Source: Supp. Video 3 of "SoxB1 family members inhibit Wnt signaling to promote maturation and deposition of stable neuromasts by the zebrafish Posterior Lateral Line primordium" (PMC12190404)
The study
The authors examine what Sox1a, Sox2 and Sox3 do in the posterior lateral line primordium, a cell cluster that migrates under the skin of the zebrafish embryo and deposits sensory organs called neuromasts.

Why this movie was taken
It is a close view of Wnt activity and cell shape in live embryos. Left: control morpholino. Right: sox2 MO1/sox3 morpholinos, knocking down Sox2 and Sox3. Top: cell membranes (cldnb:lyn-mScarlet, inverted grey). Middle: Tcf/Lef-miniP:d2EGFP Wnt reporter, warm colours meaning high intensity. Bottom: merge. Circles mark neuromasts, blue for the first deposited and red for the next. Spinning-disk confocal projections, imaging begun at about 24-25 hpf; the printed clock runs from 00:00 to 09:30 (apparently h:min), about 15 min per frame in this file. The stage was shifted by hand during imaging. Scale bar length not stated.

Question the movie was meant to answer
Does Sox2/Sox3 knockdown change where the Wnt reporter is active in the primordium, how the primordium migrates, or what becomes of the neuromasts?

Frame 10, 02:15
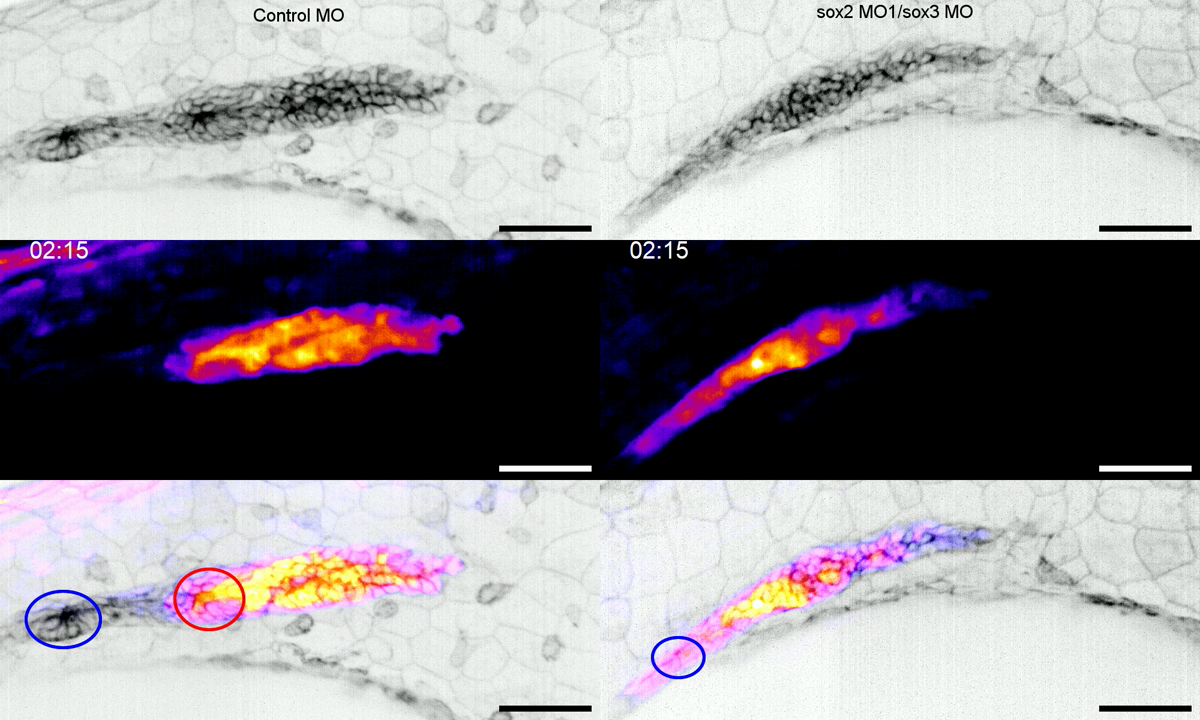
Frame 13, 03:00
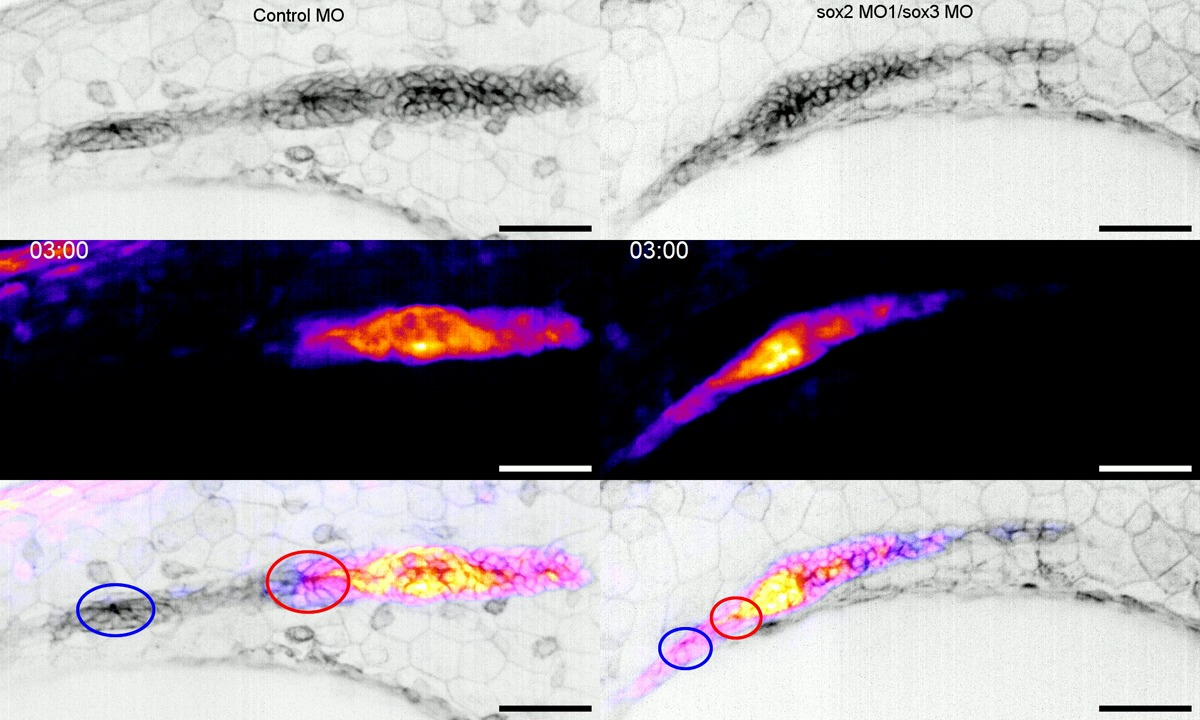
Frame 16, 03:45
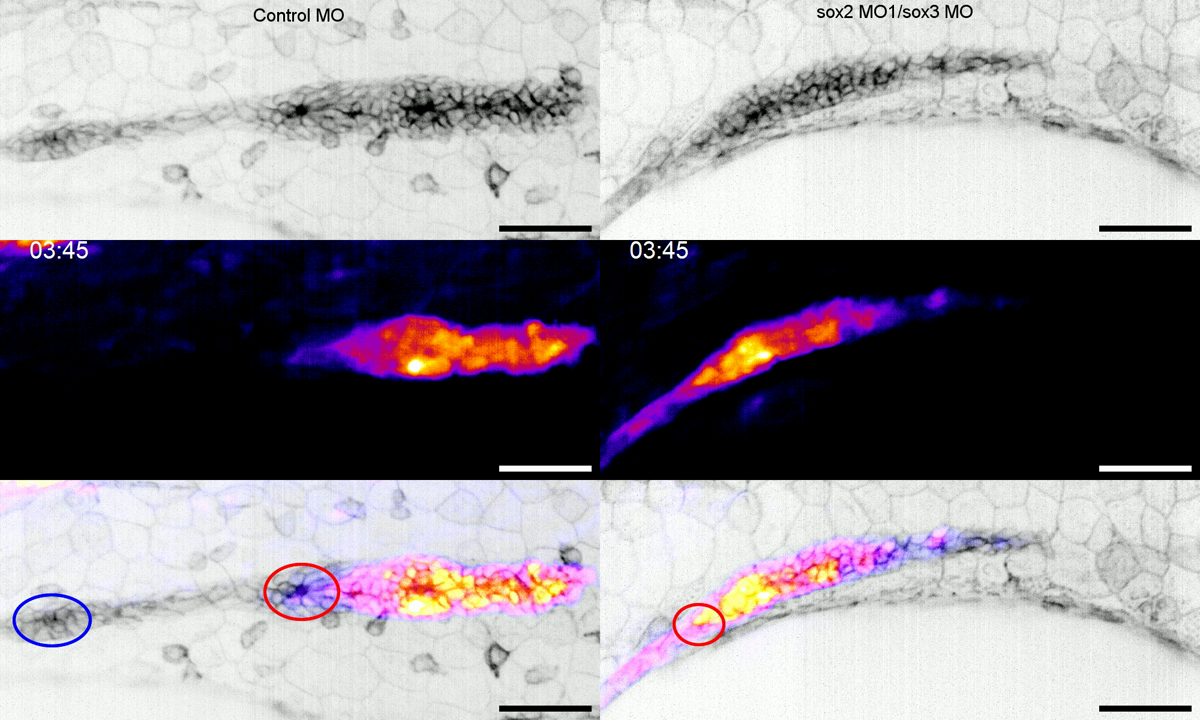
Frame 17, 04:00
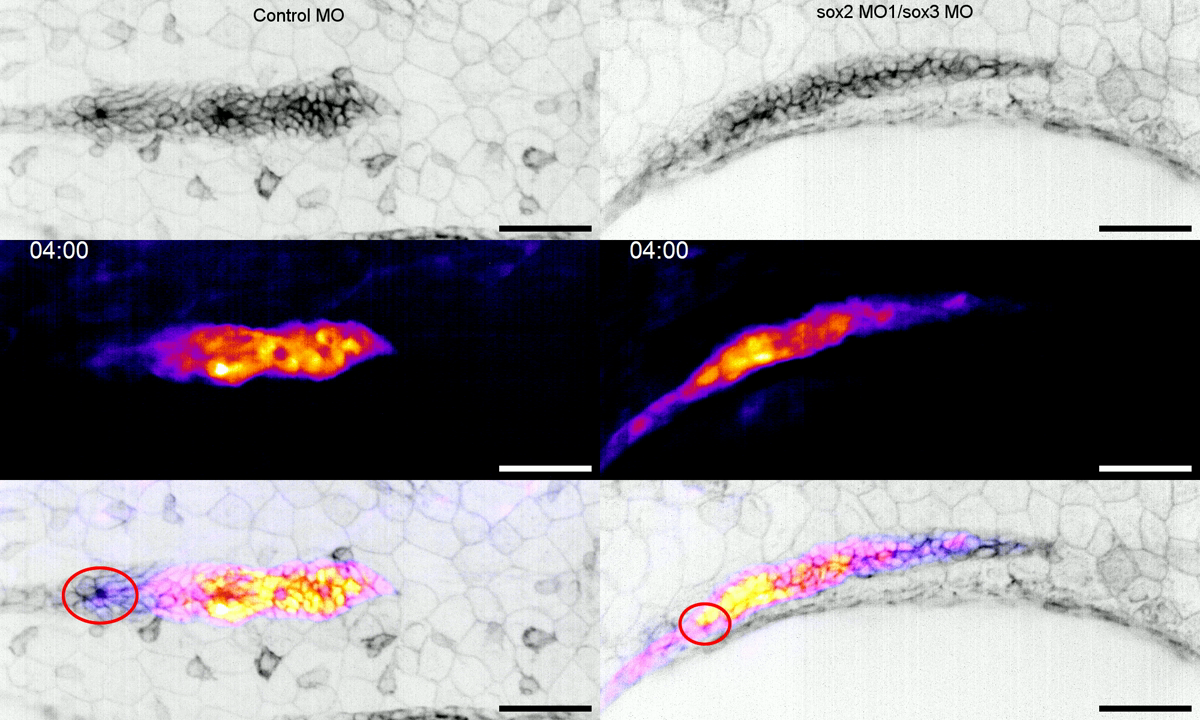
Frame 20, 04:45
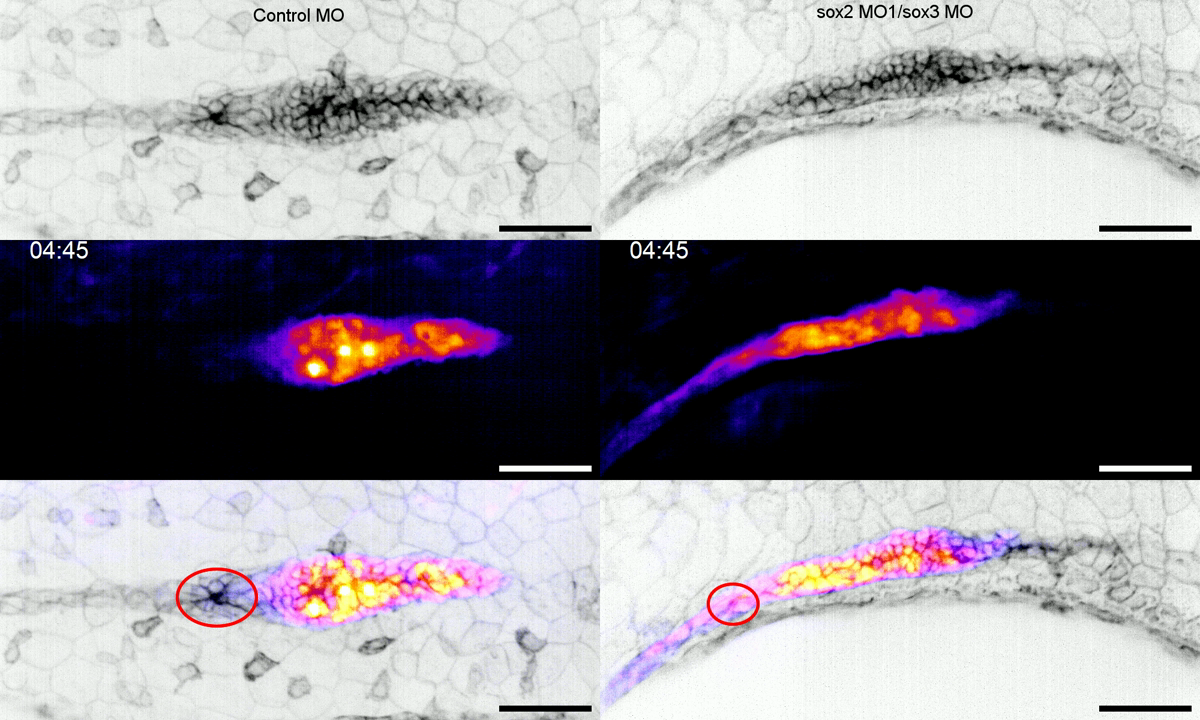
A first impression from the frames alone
Double-morphant leading cells are reporter-poor while the middle is strong, so the Wnt peak may be displaced as well as poorly restricted. Seen: from about 02:00 a narrow cell chain at the front carries clear membranes but little reporter, most obvious at 02:30-03:45, 04:45-05:45 and 07:15-08:00, while output peaks mid-body and grades toward both ends. Control leading cells often report strongly, especially after 06:00. Established: the leading domain is normally Wnt-active. Inference: simple rearward expansion of Wnt would leave the front bright, so leading progenitor identity may also be weak, or different cells may occupy the tip. The main alternative is thickness: the bell-shaped reporter follows projected tissue depth, and the control's thin tip at 09:30 is dim too.

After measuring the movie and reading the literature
Front stays Wnt-reporter-poor, then brightens late
In one zebrafish embryo with Sox2 and Sox3 knocked down, the front of the migrating lateral-line cluster carried little Wnt reporter for about ten hours while the middle was bright, and the front then lit up at about 12 to 13 hours, so a front-high pattern looks delayed rather than permanently lost.

Limits first: this is one morphant and one control embryo, with morpholinos, projected images, no depth reference, no control before 00:00 and no cell tracking.

In the normal lateral-line primordium the leading cells are Wnt-active and trailing cells lose Wnt output as they form neuromasts. The paper argues that Sox2 and Sox3 shut Wnt off at the back. The first reader noticed that the front of the double knockdown seemed reporter-poor.

That is seen. In 9 of 9 morphant frames (02:00-07:45) the first 80 px carried at most 15% of peak reporter; in 15 of 15 control frames it carried at least 41%. Membrane signal at the fronts was similar. The first reader's "displaced peak" is weaker: before 06:00 the control peak also lay mid-body, in 9 of 9 frames. What is unusual is how low the morphant front falls.

Thickness does not explain all of it. In 4 of 4 frames at 02:30-04:00 the thin strand trailing behind the primordium read 57-86 against 2-5 at the front, with weaker membrane; it was narrower in 3 of the 4. Against this, in 3 of 9 frames (05:15, 05:45, 07:45) the rear was no brighter than the front, and before 12:00 the tip was brighter when wider. Thickness therefore probably contributes.

The longer movie of the same embryo changes the meaning. The front stays low to 12:00, then brightens between 12:15 and 13:00. At the same 15-18 px width, 13 earlier frames had hue 0.17-0.22 and the two at 12:15-12:30 had 0.27 and 0.31. From 13:00 to 14:30 front and body match while the rear is dim, like a control. At the start, tip signal was moderate and then faded by 03:00, a reading from the display only.

My reading is a temporary Wnt-low front and late front-high polarity, not lasting loss of leading identity. Cause is untested. Expanded dkk1b (Fig. 6B) is one candidate. The main rivals are brighter body cells overtaking a dim tip, which the stall and surge at 08:00-12:30 would fit, and a normal early state not covered by the control.

The paper shows the dim front in Fig. 4Q, and a pale-lef1 front tail in a Fig. 4F mutant, without comment. Fig. 5B speaks against complete loss, with lef1 still at a morphant front. Among related papers opened, Itch morphants keep lef1 leading. Left as new are the measured low front and its late reversal, in one embryo.

Deciding test: lef1 and axin2 with a ubiquitous 3D reference in several mutants and younger controls, plus tracked tip cells across 11-13 h.

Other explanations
1. Cell composition: dim cells occupy the tip and brighter body cells overtake them. About 20%. FOR: a dim strand pushes forward at 02:15-03:00; the tip stalls at 08:00-09:00 and surges at 11:30-12:30 before brightening. AGAINST: nothing decisive; not tracked.
2. A normal early state seen late: ordinary young primordia may have a dim front, and the morphant is merely young. About 12%. FOR: the control also becomes more front-weighted with time; no control before 00:00. AGAINST: 15 of 15 control frames at 0.41 or more, and the two roughly position-matched pairs differ about five-fold.
3. Morpholino or single-embryo oddity. About 8%. FOR: n=1. AGAINST: the Fig. 4F mutant example.
4. Projected depth as the main cause: about 6%. FOR: width and brightness rise together before 12:00; 3 of 9 rear-strand frames do not help. AGAINST: 4 of 4 early rear-strand frames and the width-matched switch. A contribution is likely.
5. Lasting loss of leading identity: about 3%; the front recovers.
6. Display floor, bleach correction or colour map: about 1%; the floor exaggerates the contrast, but bright rear cells share the same frame.

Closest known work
Nearest, opened: PMC12190404, the source. Same embryos; it reports Wnt expansion to the rear and displays the dim front in Fig. 4Q. Left as new: that the front is far below the body, measured, and that it becomes front-high at 12-13 h. It cites Neelathi 2018 for migration-driven polarisation of an initially primordium-wide Wnt domain; that paper was not found or read.
PMC4219781 Itch (opened, passages): slower primordium and raised lef1 in morphants, but lef1 stays in the leading part; no transient front loss in the passages.
PMC4596637 Amotl2a (opened, passages): expanded lef1 and a TCF reporter in morphants; no transient front loss in the passages.
PMC3016277 (opened, passages): gene survey; nothing on this.
PMC5393887 and PMC3897714: abstracts only. McGraw 2011 and Valdivia 2011 (Lef1): cited in PMC4596637, not read.

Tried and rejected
Thickness as the whole cause: disfavoured by 4 of 4 early rear-strand frames and by width-matched frames, but not excluded as a contributor. Permanent loss of front Wnt activity: rejected by the long movie. A mid-body peak as the abnormal feature: dropped, because the control peak is mid-body in 9 of 9 frames before 06:00. Control numbers from the long movie: not used, since automatic tips often picked other tissue. Absolute morphant/control brightness: not used. Per-cell tracking across the switch: not attempted at 15 min.

